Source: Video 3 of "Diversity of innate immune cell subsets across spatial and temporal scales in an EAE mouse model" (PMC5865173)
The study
The authors induce experimental autoimmune encephalomyelitis (EAE, a multiple sclerosis model) with MOG peptide in Thy1-CFP//LysM-EGFP//CD11c-EYFP mice and follow immune cells, axons and vessels by flow cytometry, histology and repeated two-photon imaging of the spinal cord.

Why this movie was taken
It is cited in the part describing shape and motility of fluorescent immune cells in the dorsal white matter of living mice, imaged through an implanted glass window. LysM-EGFP labels neutrophils, monocytes and monocyte-derived dendritic cells. In the paper's intravital figure EGFP cells are green, EYFP cells yellow, CFP neurons cyan, blood vessels red and dura collagen blue; this movie is presumed to use the same colours. Single panel, 50 frames, 100 by 100 pixels. Post-induction day, frame interval and scale are not given.

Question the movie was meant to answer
What shapes do the EGFP cells take, and do their shape and position change over time?

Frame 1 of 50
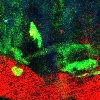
Myeloid cells, reported by LysM-EGFP, are gathered around a large vessel at the dorsal surface of the spinal cord, where in EAE the blood–CNS barrier becomes an entry route for neutrophils and monocytes. In healthy cord few such cells are present. From other work, autoreactive T cells activate the endothelium and local macrophages; blood leukocytes then roll, arrest and crawl on the wall, cross it, and move through perivascular and meningeal spaces, where some monocytes become CD11c-expressing dendritic cells.

The cells already take distinct shapes by location. A compact, rounded cell lies within the vessel outline, probably adherent in the lumen, though a cell lying over the vessel cannot be excluded. Elongated cells hug the vessel margin, one broad and one very thin, as expected of perivascular cells flattened along a wall. Away from the vessel a spindle-shaped cell tapers to a narrow tail, suggesting polarised migration. Some cells carry mixed signal, which could mean CD11c-EYFP co-expression or, over the vessel, overlap with its label. Fainter, diffuse EGFP probably comes from cells outside the focal plane, and little Thy1-CFP axon signal is evident.

One frame cannot separate crawling from resident cells; the movie will test which shapes change and which cells move.

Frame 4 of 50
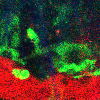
Leukocytes are being held at the vessel surface rather than swept away by flow. The rounded EGFP cell persists and creeps along the wall, then the profile becomes two-lobed and nearly doubles in area. Because its original half has hardly moved since the preceding frame, a second myeloid cell has probably joined it, by crawling in or arresting from blood; one spreading cell is less likely. Integrin-dependent adhesion to inflamed endothelium would explain this, but whether they sit inside the lumen or on top of the vessel stays unresolved. A brief dimming and recovery on the way fits a small focal shift.

Away from the vessel, the spindle-shaped cell pulls in its blunt far end while its narrow end reaches toward the vessel, dim and curved. Judged against its neighbours, the cell advances narrow end first, so the "tail" I named earlier is more likely its leading process. The elongated cells at the vessel margin stay put, the broad one becoming more irregular, suggesting local membrane remodelling without migration.

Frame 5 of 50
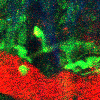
Contact at the vessel surface is proving brief for one of the paired rounded EGFP cells, which are back to a single compact cell. Measured against neighbouring cells, because the whole tissue shifted, the remaining cell holds the place of the half farther from the vessel margin, while the other half has gone. A second leukocyte probably adhered weakly and then detached, crawled on or left the focal plane. One cell spreading and retracting remains possible. Tissue movement during the scan is a poor explanation, because the cells lying at the same level outside the vessel were not doubled. Either way, the persisting cell is held more firmly, having stayed within about half its own diameter since the movie began.

The spindle-shaped cell barely advances. Its body becomes shorter and plumper while the tip of its process brightens into a small swelling, probably as cytoplasm enters it or the tip comes into focus. This fits probing before a move more than steady migration. The elongated perivascular cells keep their places, as anchored or resident cells would.

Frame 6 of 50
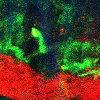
The last rounded myeloid cell at the vessel has let go or left the imaged plane. Its EGFP is absent and vessel label fills its former place, while neighbouring cells have only shifted together with the tissue. Its abrupt loss, with no trail or nearby new position, fits detachment into blood flow, and so favours a cell inside the lumen. A move in depth remains possible. A profile had kept this place through all five earlier frames with only slight creep, so if it was one cell its arrest or slow crawling was more than a passing touch, and outlasted that of the neighbour seen beside it for one frame.

The spindle-shaped cell is filling its process. The thin neck thickens and brightens into a continuous stalk with a broad tip, while tip and rear barely move relative to neighbours. Cytoplasm is probably being pushed forward by actomyosin contraction at the rear, although better focus on the stalk could contribute. This strengthens the case for a leading process.

The elongated perivascular cells stay in place; their uneven brightness changes could reflect a small focal shift.

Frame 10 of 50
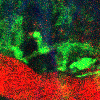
The broad myeloid cell beside the vessel is contracting from a stretched form into a plump, bright ovoid. Its body fills out first, then the bridge at one end thins and a gap opens, leaving a smaller EGFP profile that probably belongs to a neighbouring cell it had overlapped. A retracting arm, probably driven by actomyosin, would explain this; a focal change could add to the brightening, but the thin cell beside it stays equally sharp. This corrects my view that the broad cell is simply anchored: it holds its place while reshaping strongly.

The spindle-shaped cell carries its mass forward. Its rear shrinks and advances slightly while its front swells into a foot that spreads sideways, as if probing or meeting an obstacle.

At the vessel, another EGFP-bright cell appears, shifts and elongates along it, then is gone. With vessel label again filling the spot, this supports transient adhesion or crawling in the lumen, though movement in depth remains possible.

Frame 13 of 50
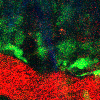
Leukocytes keep passing through or briefly touching the vessel. An EGFP-positive cell appears in the lumen outline as a faint streak, then a bright, compact cell appears farther along, close to the wall, and then that place is empty while a dim profile appears deeper in the lumen. Each lasts one frame at its position, so they may be one cell or several. Rolling or brief tethering in flow fits better than firm arrest, and the streak is probably a cell moving during the scan.

Beside the vessel, the broad cell grows a tapered process from its formerly blunt end while its body stays in place, suggesting renewed protrusion after contraction. The very thin cell now joins a thicker, bright portion, so what I called a thin cell may be one process of a larger perivascular cell.

The spindle-shaped cell's rear thins while its front becomes more compact, with little net advance. Its final dimming, shared with diffuse neighbours while wall-hugging cells stay sharp, is probably a focal shift, not departure.

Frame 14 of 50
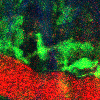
The myeloid cells form a more connected network beside the vessel than the last plane showed. The spindle-shaped cell brightens again in the same place, and the diffuse cells around it sharpen while the very thin perivascular process fades. This shared change supports my reading that its dimming was a focal shift rather than departure. Its narrow rear and broad foot are now clear, and the foot reaches a little farther toward the vessel. The foot overlies a thin arching strand that has run between the neighbouring myeloid cells since the first frame, when the spindle cell was still short of it. The fine lines on either side are therefore that strand, probably another cell's process, and not filopodia of the foot.

The broad cell keeps its body in place while its tapered process appears longer and meets the small EGFP profile across the earlier gap. Renewed protrusion is likely, with focus contributing. The reconnection weakens my view that this profile is a separate cell; it may be a remnant of the same arm.

In the vessel, the dim profile is gone, as a passing cell would be. A faint mixed-signal profile elsewhere in the outline only looks new: it has been at that spot from the start and strengthens as focus improves, so it is a fixed cell or wall structure just out of plane.

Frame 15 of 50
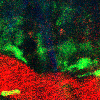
Another leukocyte is caught in the vessel, this time stretched into a narrow, bright rod lying along the far wall, where no cell was seen in the preceding frame. Such a sudden arrival fits delivery by flow. The rod could be a cell drawn out while tethered or crawling along that wall, or a rounded cell smeared as it moved during the scan. Its mixed signal probably includes overlapping vessel label, so CD11c-EYFP expression cannot be concluded. The fixed mixed-signal profile dims with the focal change.

Beside the vessel, the broad myeloid cell keeps its place but looks more compact, with a thinner process still reaching toward the small profile. Partial retraction is possible, but the spindle-shaped and diffuse cells dim together while the wall-hugging cells stay sharp, indicating that focus has swung back. This step therefore adds no clear migration to the spindle cell's slow approach so far, in which its whole body has moved toward the vessel by about one round-cell diameter. The very thin process again joins a bright cell body, supporting a single perivascular cell.

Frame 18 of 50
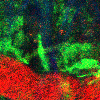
Leukocytes still pass through the vessel while the cells outside stay and reshape. The rod is replaced by a needle-thin EGFP streak elsewhere in the lumen, alongside a separate compact, round cell near the far wall; both are gone a frame later. Such different shapes together favour a fast cell smeared during the scan and a slower or briefly tethered one. The round cell's pure EGFP profile, apparently excluding vessel label, supports a luminal position.

Focus then swings back toward the spindle-shaped cell: it and its diffuse neighbours brighten. Its broad foot, seen at similar focus earlier, is now a slender process ending near the vessel wall. The front has therefore extended by about one round-cell diameter with little advance of the rear, the cell's largest forward reach so far. The broad cell flattens and lengthens along the wall while keeping its place, although focus exaggerates this.

The faint mixed-signal profile in the vessel stays in its one spot and brightens with focus, as a fixed cell or wall structure lying out of plane would.

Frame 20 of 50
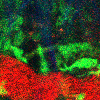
The spindle-shaped myeloid cell is now bringing up its rear, which turns its slow approach and long forward reach into faster displacement. Its trailing tip draws toward the vessel in both steps, faster in the second, while its front broadens into a foot at the wall. The front advances little, so the cell shortens, as expected when actomyosin contracts the rear behind an anchored front. It dims at the end, perhaps from focus, but the rear was already withdrawing while the cell was bright. Nothing shows it crossing the wall.

Another perivascular cell looks slender, then plump, while its tip stays put. Because it plumps as the spindle and diffuse cells dim, as it also did in the earlier dim planes, focus explains this better than cytoplasm flowing along the vessel. The broad cell rounds up and keeps a thin, now forked process.

In the lumen outline, the fixed mixed-signal profile looks longer, then dims with focus. Two new EGFP-bearing cells appear elsewhere near the far wall, consistent with delivery by flow.

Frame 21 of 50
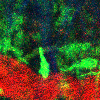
The spindle-shaped myeloid cell now has most of its mass at the vessel wall. It has become a sharp wedge, with a broad, bright front and a tapered rear that has drawn in slightly further. Its front reaches a little past the vessel margin, while neighbouring cells barely shift. Forward cytoplasmic flow behind an adherent front would explain this, though better focus contributes to the brightening and may reveal a tip that was already there. The mixed signal at the tip probably reflects overlap with vessel label, so the cell may be pressing on or lying over the wall; crossing is not shown.

The perivascular cell that looked plump is thin and dim again. So rapid a reversal, just as the spindle cell sharpens, again points to focus. The broad cell stays in place with its tapered process, but the fork is no longer clear.

In the vessel, one EGFP-bright cell has gone, while the other keeps its place near the far wall for a second frame, fainter, as a briefly tethered cell might. The fixed mixed-signal profile is bright again, as expected when focus returns.

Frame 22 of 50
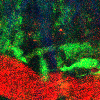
The spindle-shaped myeloid cell pulls in its rear while keeping its front at the vessel wall. The trailing tip withdraws by about one round-cell diameter in a single step, leaving at most a faint neck, and the mixed-signal front lies slightly farther over the vessel. The cell also narrows and dims as the vessel, the broad cell and the perivascular cell on the other side sharpen, so the focal plane has swung again. Focus alone does not explain the shortening, because the rear was still visible in a similar plane two frames earlier. Contraction of the rear behind an adherent front is the likely drive; the front's gain is too small to show crossing.

The rear has drawn back to the near side of the thin arching strand it had overlapped. The strand ran along the same course before the cell arrived, so it is not a trailing attachment but probably another cell's process.

The perivascular cell is plump and bright again with its tip in the same place, a further reversal that fits focus. The broad cell also holds its position, and its process looks thicker but no longer.

Within the vessel outline, the edge cell is gone, fitting transient passage or brief tethering, while the fixed mixed-signal profile persists only dimly.

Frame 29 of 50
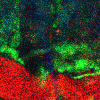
The spindle-shaped myeloid cell continues hauling its rear toward the vessel while its front pushes farther over it, so the shift is real displacement. The rear withdraws early, pauses, then shortens again to a stub, while the mixed-signal front lengthens even though the vessel margin beneath it moves little. Rear contraction behind an adherent front probably drives this. A short side branch appears at the wall and persists, as if probing sideways. Crossing is still not shown: the overlap could mean crawling over the outer wall, and the cell's final dimming is partly focus. The arching strand stays in place as the cell leaves it behind, as another cell's process would.

The broad cell gradually rounds up in place; its last blurring coincides with the thin process sharpening, suggesting a focal shift.

Inside the vessel, a streak and then an elongated, bright-rimmed cell each appear for one frame, consistent with leukocytes carried by flow. The fixed mixed-signal profile recurs in its place.

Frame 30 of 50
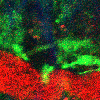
The spindle-shaped myeloid cell remains attached at the vessel wall, a compact body with its front over the vessel and a short side branch outside it. It sharpens and its branch looks thicker, but the whole tissue has shifted and the cell has moved almost entirely with it. Any further gain over the vessel is too small to show migration or crossing. Its return supports my reading that the last dimming was mainly focal.

The broad cell again shows a bright body joined to a tapered process, whose tip holds its place relative to neighbours. Because it sharpens as the very thin process fades, the focal plane has probably swung back, so the recent rounding may be partly apparent and the process was probably never withdrawn.

The arching strand keeps its course between neighbouring myeloid cells, now clear of the spindle cell. Within the vessel outline, the fixed mixed-signal profile keeps its place, while a fainter profile near the thin process is gone.

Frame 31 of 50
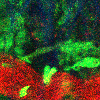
The spindle-shaped myeloid cell now shows a clear fork at the vessel wall: one arm lies over the vessel and the other reaches along its outer margin, with a deep cleft between them. Both tips have moved with the tissue, so the cell gains no ground. Two competing protrusions would fit a cell exploring directions before committing, but the thin process has faded and the diffuse cells are clearer, so a focal shift probably reveals much of the fork. Mixed signal now also fills the side arm, mostly outside the vessel outline, where vessel overlap explains it less easily. Some CD11c-EYFP expression is possible, but the EGFP there is at the top of the display range, so spill-over from a very bright cell would look the same.

Inside the vessel outline, a bright, compact cell with one pointed end appears where none was seen before, consistent with a leukocyte delivered by flow and perhaps briefly tethered. The fixed mixed-signal profile keeps its place.

The broad cell remains an anchored ovoid; its dimmer process is probably out of focus. The arching strand now meets the perivascular cell's tip more clearly, as a process or contact.

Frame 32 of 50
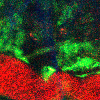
The spindle-shaped myeloid cell loses its fork and becomes a compact wedge at the vessel wall. The cleft between its arms fills with EGFP, and the arm over the vessel shortens while the side arm's tip only follows the tissue shift. It may be withdrawing one protrusion as the other persists, as exploring cells do. However, the vessel and the very thin process sharpen together, so a focal swing could account for much of this, and retraction needs to persist to be believed. There is still no sign of crossing. Mixed signal remains at the brightest part of the side arm, which fits spill-over from intense EGFP as well as CD11c-EYFP expression.

The perivascular cell across the gap sharpens along the wall, its tip in place, while the arching strand fades where they seemed to meet. The strand therefore probably lies at another depth, which weakens my suggestion of contact.

In the vessel, the pointed cell is gone and vessel label fills its place, fitting transient passage or brief tethering. The fixed mixed-signal profile remains, dimly. The broad cell stays anchored, its process visible again.

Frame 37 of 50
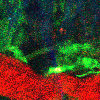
The spindle-shaped myeloid cell has resolved its two competing arms: it withdraws the one over the vessel and turns along the outer margin toward the broad cell. The arm over the vessel fades first and shrinks to a faint remnant, while the side arm lengthens quickly, then carries most of the EGFP signal along the wall. Because this persists as the vessel edge and thin process barely move, I read it as real repolarisation, probably with actin growth at the new front and contraction of the losing arm. It argues against a cell committed to crossing and favours crawling along the abluminal surface.

Its new front meets the broad cell's tapered process and their signals merge, so contact is possible, but overlap in depth is not excluded. By the end the link to the broad cell's body is dim, leaving the boundary between the two cells uncertain. Mixed signal travels with the turning front, away from the vessel label. It is confined to the part where EGFP is saturated, so spill-over from a cell brightened by compaction is at least as likely as CD11c-EYFP expression.

The fixed profile in the vessel fades, and no clear new luminal cell appears.

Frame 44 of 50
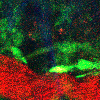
The turned myeloid cell is consolidating along the outer vessel wall rather than travelling farther. Its remnant over the vessel fades, returns briefly, then is lost, leaving a compact spindle with little net advance. This completes the repolarisation and further argues against crossing.

The broad cell first looks rounded and dim-centred, then fills out and extends toward its neighbour, its near edge keeping that small gain. The thin process's tip holds its place, so some of this is probably real protrusion, although the process's fading remainder suggests a focal contribution. A continuous EGFP bridge now joins the two cells; sustained contact is plausible, but overlapping processes are not excluded.

Mixed signal spreads through the turned cell's thicker body, wherever its EGFP is saturated, and not into its thinner ends. A compact, very bright cell spilling into the other channels would give this pattern, so it does not establish CD11c-EYFP expression.

In the vessel, rounded cells appear and vanish. One spot near the far wall is occupied in two successive frames, round then elongated, fitting brief tethering or two passing cells. The fixed profile brightens again, so its earlier fading was not departure.

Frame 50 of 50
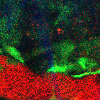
The perivascular myeloid cells end the movie settled at the vessel wall while leukocytes behave in two ways inside the vessel outline. A dim EGFP-bearing body that displaces the vessel label appears just inside the near wall and slides along it over the last five frames, covering about one body length, with label closing behind it. It is probably a leukocyte crawling on the endothelium, partly out of plane; a cell pressing the wall inward is less likely because label surrounds its trailing side. Meanwhile oval cells, a long streak and a ring-like cell near the wall follow one another. A dimmer profile then lies a short distance away, fitting brief crawling or separate cells.

The turned cell makes no clear net advance. Its bridge to the broad cell thins early and stays faint and patchy, about as weak as before it thickened, until it nearly disappears in the last plane. Intermittent touching or overlapping processes both fit.

The broad cell stays full and in place until its last-moment collapse to a small patch. The thin process sharpens and the arching strand fades at the same time, so this is probably a focal shift, not contraction. The turned cell loses its mixed signal in that plane yet keeps EGFP, which favours spill-over from its brightest plane, or an overlapping structure, over CD11c-EYFP throughout the cell. The fixed luminal profile fades, again perhaps with focus.

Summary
In EAE, blood myeloid cells meet inflamed endothelium, and some enter the tissue around the vessel. This movie shows LysM-EGFP cells behaving differently inside and outside one vessel; times are frame numbers because the interval is unknown. Within the vessel outline, most round cells, rods and streaks appear for a frame or two (7–8, 11–16, 20–31, 41–49), fitting flow and brief tethering, although depth is unresolved. Two stay longer: a round profile holds almost the same place through 1–5, and a dim body that displaces the vessel label slides along the near wall in 46–50, probably adhesion and crawling. Outside, a broad cell and cells hugging the wall hold their places while some change shape, largely through focal shifts.

One spindle-shaped cell migrates, about four round-cell diameters by frame 27. It approaches slowly from the start, swells and extends its front (4–18), then moves about three times faster as it draws its rear toward the vessel (18–24, largest step at 22), probably by actomyosin contraction behind an adherent front. At the wall it forks (31). By 37 it has withdrawn the arm over the vessel and turned along the outer margin, where it stays to frame 50. I saw no wall crossing.

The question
The movie answers the question partly. EGFP cells are round or oval, rod-like, spindle-shaped, forked, or flattened along the wall with tapered processes. In the same reporter mice after spinal injury, circulating LysM-EGFP cells are likewise round and tissue ones extended (PMC7824803). Shape clearly changes in the spindle cell: tapered in frame 1, columnar in 20, forked in 31 and lying along the wall in 50. Its position changes too, from away from the vessel to its outer margin. The broad cell reshapes around a nearly fixed position (1, 13, 20, 31). Most luminal cells change position too fast to be tracked individually. Focal swings exaggerate many shape changes, most strongly at frame 50. Speeds in real units and cell types cannot be determined. CD11c-EYFP co-expression is not established: the spindle cell's mixed signal appears mainly where its EGFP is saturated, and is lost at frame 50.

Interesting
The spindle cell moves toward the vessel, then turns along it. It may be following a perivascular cue, or failing to enter the vessel. I am fairly confident of the path, but not of the cause. Volumetric tracking of many cells, with chemokine-receptor blockade, could test this.

Its route and turning point lie beside a strand of presumed collagen signal, which the turned cell overlaps from about frame 34. Matrix could guide it, but this is one cell and overlap in depth is possible, so confidence is low. Second-harmonic imaging with three-dimensional tracking would show whether paths follow fibres.

A mixed-signal profile stays at one place within the vessel outline from the first frame and brightens when the cells outside are in focus. It is probably a fixed cell or wall structure out of plane rather than a patrolling monocyte; confidence is moderate. The body sliding along the wall in 46–50 is a better candidate for crawling: intraluminal crawling of monocytes is raised in spinal cord vessels during EAE (PMC5332504). Fast z-stacks with an endothelial label would locate both, and integrin blockade would test adhesion.

